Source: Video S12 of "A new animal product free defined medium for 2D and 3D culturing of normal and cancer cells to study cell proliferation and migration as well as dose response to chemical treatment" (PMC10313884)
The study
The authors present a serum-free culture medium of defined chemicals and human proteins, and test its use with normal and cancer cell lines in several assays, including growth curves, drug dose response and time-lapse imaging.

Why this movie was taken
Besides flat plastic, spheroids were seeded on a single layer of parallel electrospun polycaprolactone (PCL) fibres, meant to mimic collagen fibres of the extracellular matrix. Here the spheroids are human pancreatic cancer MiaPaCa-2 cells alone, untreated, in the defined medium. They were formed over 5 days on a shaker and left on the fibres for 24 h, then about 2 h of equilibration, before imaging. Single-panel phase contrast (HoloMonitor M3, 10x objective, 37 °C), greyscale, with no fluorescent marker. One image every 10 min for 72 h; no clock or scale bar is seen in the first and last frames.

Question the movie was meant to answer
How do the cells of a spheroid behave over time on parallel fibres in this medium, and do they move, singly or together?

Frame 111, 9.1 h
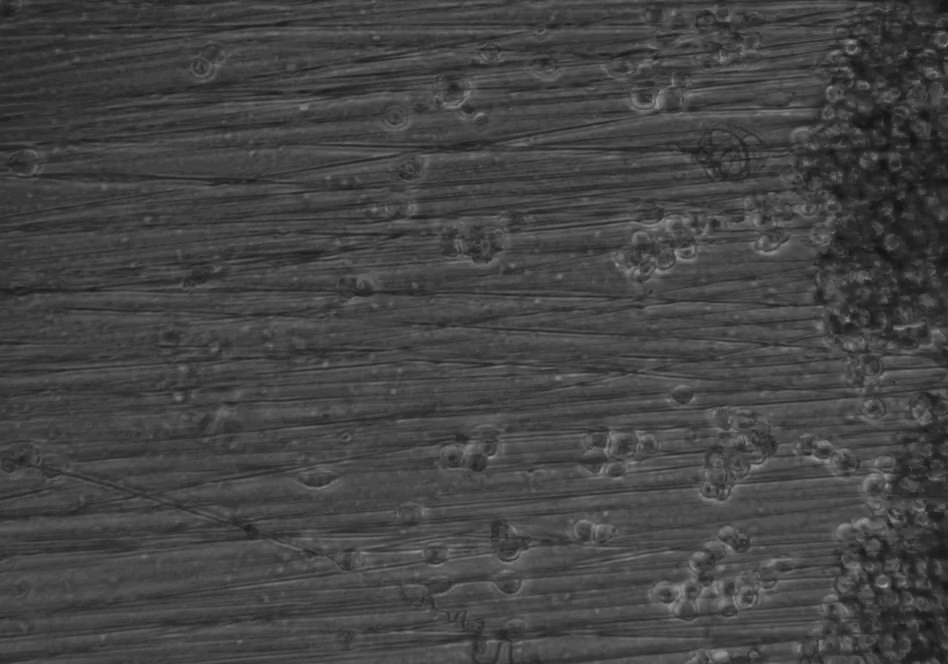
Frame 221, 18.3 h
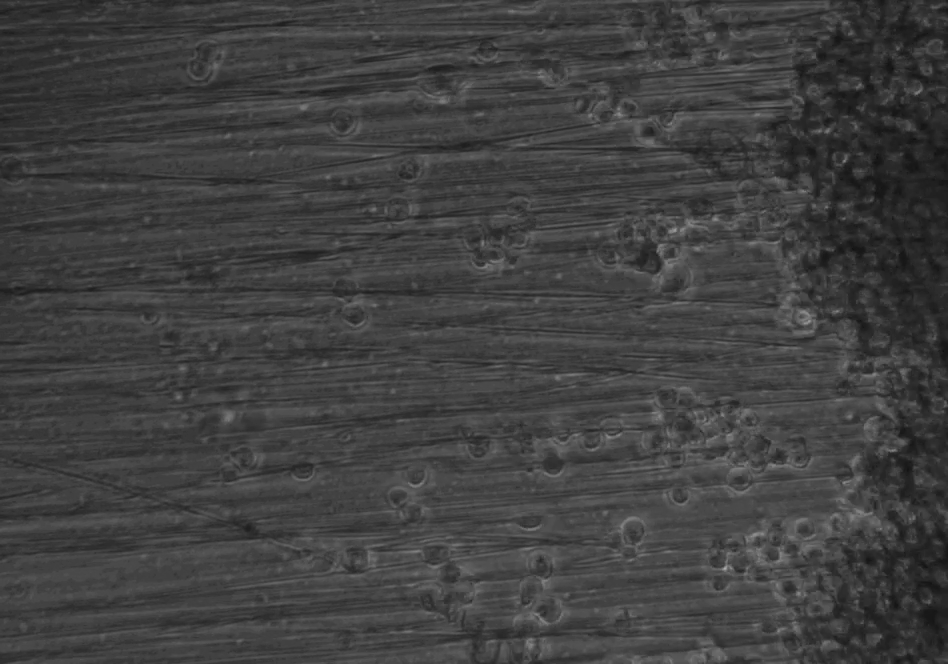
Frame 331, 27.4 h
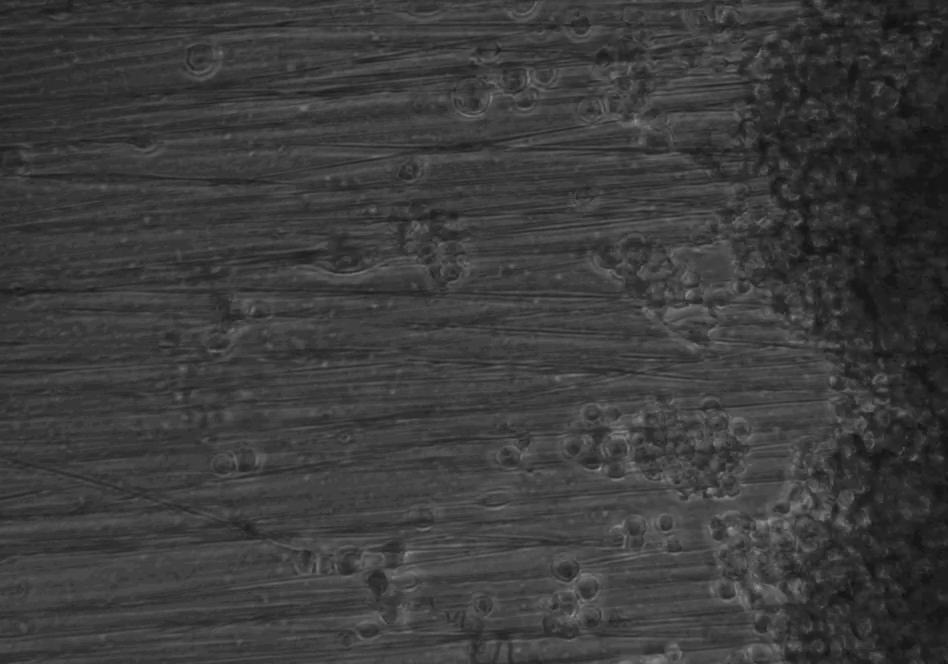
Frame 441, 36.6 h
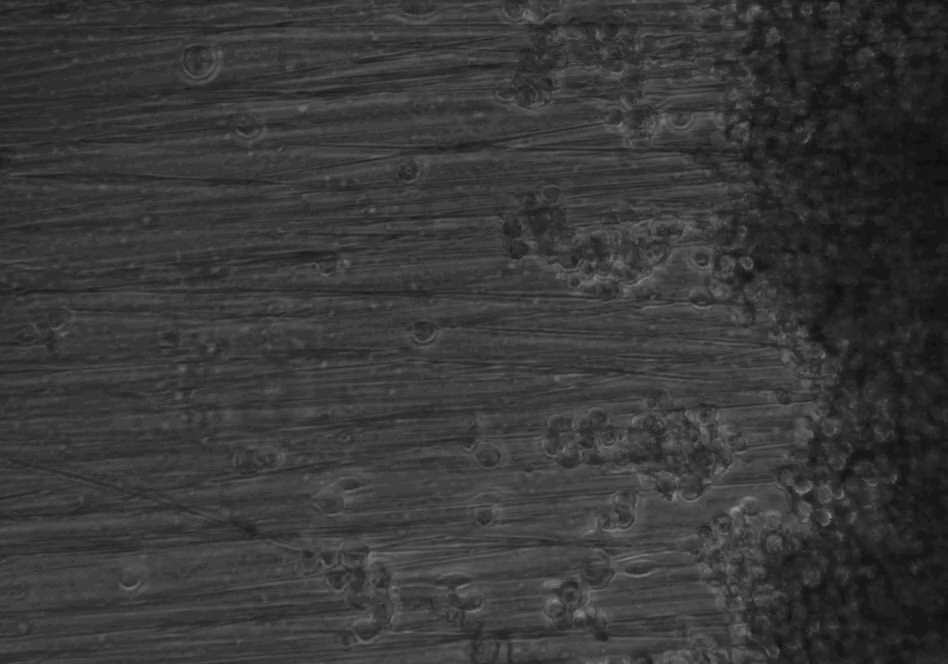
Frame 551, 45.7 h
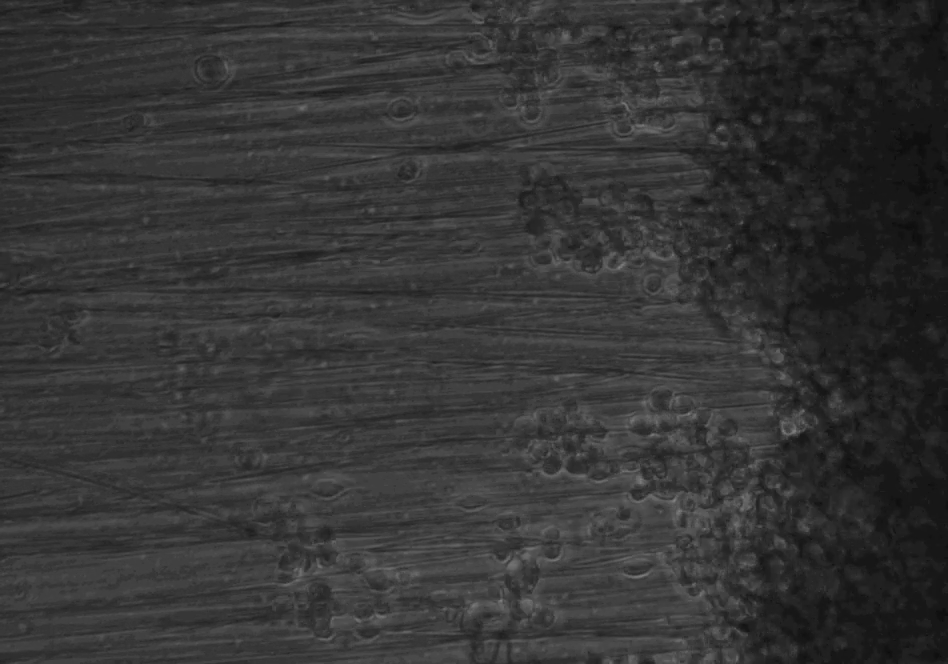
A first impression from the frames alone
Group springs back toward the spheroid as its leading spindle cell detaches and runs away. The frames show the group shifting outward by 27.4 h with a long spindle cell at its outer side. By 28.8 h the spindle cell is far out along its fibre, and the group lies back near its starting place. A nearby round cell stays fixed, which argues against drift. Inference: the leader held the group under elastic tension, so detachment released a recoil. In other systems, leader cells are known to pull followers. A natural 'cut' experiment, with opposite movements of leader and followers, is rarely seen in a weakly cohesive line such as MiaPaCa-2. The alternative is that the group contracted actively and thereby broke the link.

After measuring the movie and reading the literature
Large cell drags a cell group, which returns
In one event, a large cell or compact clump coming from the spheroid met a small group of cells, moved outward with it for just under an hour, parted from it and kept going, and the group then moved back to about where it had been.

This is one event in one movie, and the cause of its last step is untested: there is no severing, inhibitor, force measurement or faster sampling. In the only other parting examined, the cells left behind did not fall back, so fall-back was seen in 1 of 2.

The movement itself is real. Between frames 321 and 343 a group beside the spheroid moves out along the fibres, parts from a large spread cell and returns. Background moves by no more than 0.3 px, so drift is excluded.

The supposed leader began as a passer-by. A large dark body leaves the spheroid edge near frames 293-299, crosses open fibre and reaches the group from its inner side at about 309. It stalls for about 40 min on contact. Group and body then move out together, and a large body emerges on the outer side at 323-329. The kymograph trace is nearly continuous, but that the same body entered and left is inferred. It covers several times the area of most small isolated cells, and could be one giant cell or a compact clump.

The group was probably carried by adhesion. Its inner edge moved outward with the large cell, and a bright line was drawn out between them at 327-331. A round cell that had kept its place for about 20 h was swallowed and is missing afterwards.

The return is not clearly a spring. The inner edge moved back 17 px between 329 and 331 with the line still visible, though the largest step came after the break. The centroid then went 430, 469, 500, 526, 532, 531 in 10-min steps; six points cannot separate a walk from an exponential. No inner tether is visible and unobstructed fibres do not shift, but the fibres under load were covered by cells. Thin retraction fibres would be missed.

Coincidence remains possible. Many traces reverse without a parting (not counted), a neighbouring large cell goes out and back in the same hours, and a small cell left at the parting later reverses too.

The source paper reports collective, back-and-forth motion on these fibres but not this event; Fig. 6 is a fixed endpoint and the supplement only captions the movie. The nearest opened paper describes sticking, chaining and walk-past on tracks. What remains new is one unreplicated example of a group carried, released and returning. Towing followed by active return is about 50% likely, elastic recoil about 20%.

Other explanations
(1) Elastic recoil of a group held under tension (first reader): about 20%. FOR: outward motion, a stretched line, a break, then inward motion that slows; the edge moves fastest (45 px in one step) after the break. AGAINST: the body came from the spheroid side; retreat began by 331; no anchor is seen on the inner side in frames 323-333, though thin retraction fibres would be invisible; unobstructed fibre patches do not move. The patch on the large cell's own fibre read up to -0.6 px at frame 337 but was covered by the cell (correlation 0.65), and the patch behind the group was occluded too, so load-bearing fibres are untested.

(2) Independent reversal of the group, timing by chance: about 20%. FOR: many kymograph traces reverse by 100-200 px (not counted); a neighbouring large round cell goes out and back and gathers small cells in the same hours with no parting; the other parting had no fall-back. AGAINST: timing within one or two frames and a visible joining line.

(3) Contact inhibition or repulsion as the main cause: about 8%. FOR: opposite motion after separation; the large cell slows on contact. AGAINST: the large cell never reverses, and the two travelled together for about 50 min.

(4) Drift, focus or splice artefact: <1%.

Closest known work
NEAREST, PMC5161303 (opened): collisions on one-dimensional tracks end in reversal, sticking, walk-past or chaining. Same: guided tracks, outcomes resembling chaining followed by walk-past. Differs: head-on pairs of single cells, neural crest data and a model; here one large body overtakes a group. What is left as new is a single unreplicated example of a large body carrying a resting group and parting from it, with the group then returning.

PMC6414652 (opened passages): cells stretch aligned fibres, lose rear adhesion and slingshot by matrix recoil. Differs: single cells, sudden forward recoil with matrix movement.

PMC10760762 (opened; no passage on recoil, retraction, detachment or ablation): abstract reports greater leader traction on aligned collagen.

PMC4776176 (opened): endothelial leaders joined to followers by actin cables and adherens junctions; no detachment recoil in the passages read.

PMC4893160 (abstract only): ablation of neural crest leaders; tests direction.

PMC13117676 (abstract only): leader-follower coupling in cell trains.

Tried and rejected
Drift and fibre-displacement tests with imposed-shift control: no movement in unobstructed patches; the patch on the large cell's fibre and the one behind the group were occluded, so uninformative. Exponential against ramp-and-stop: six points, not decisive. Row-banded group centroid: contaminated, not used. First background mask: merges the group with neighbours before 323, so mainly used for edges; centroids from a check. Second large-cell parting, frames 713-783: cargo leaves the field with the cell, no return seen; this counts against a general fall-back rule. Neighbouring large cell: out and back with no parting; supports the chance rival. S11 kymograph: fast single tracks, no comparable group event noticed, jumps near frames 117 and 400. S6: some very large cells on flat plastic, no towing test. Chance rate of reversals: not measured.

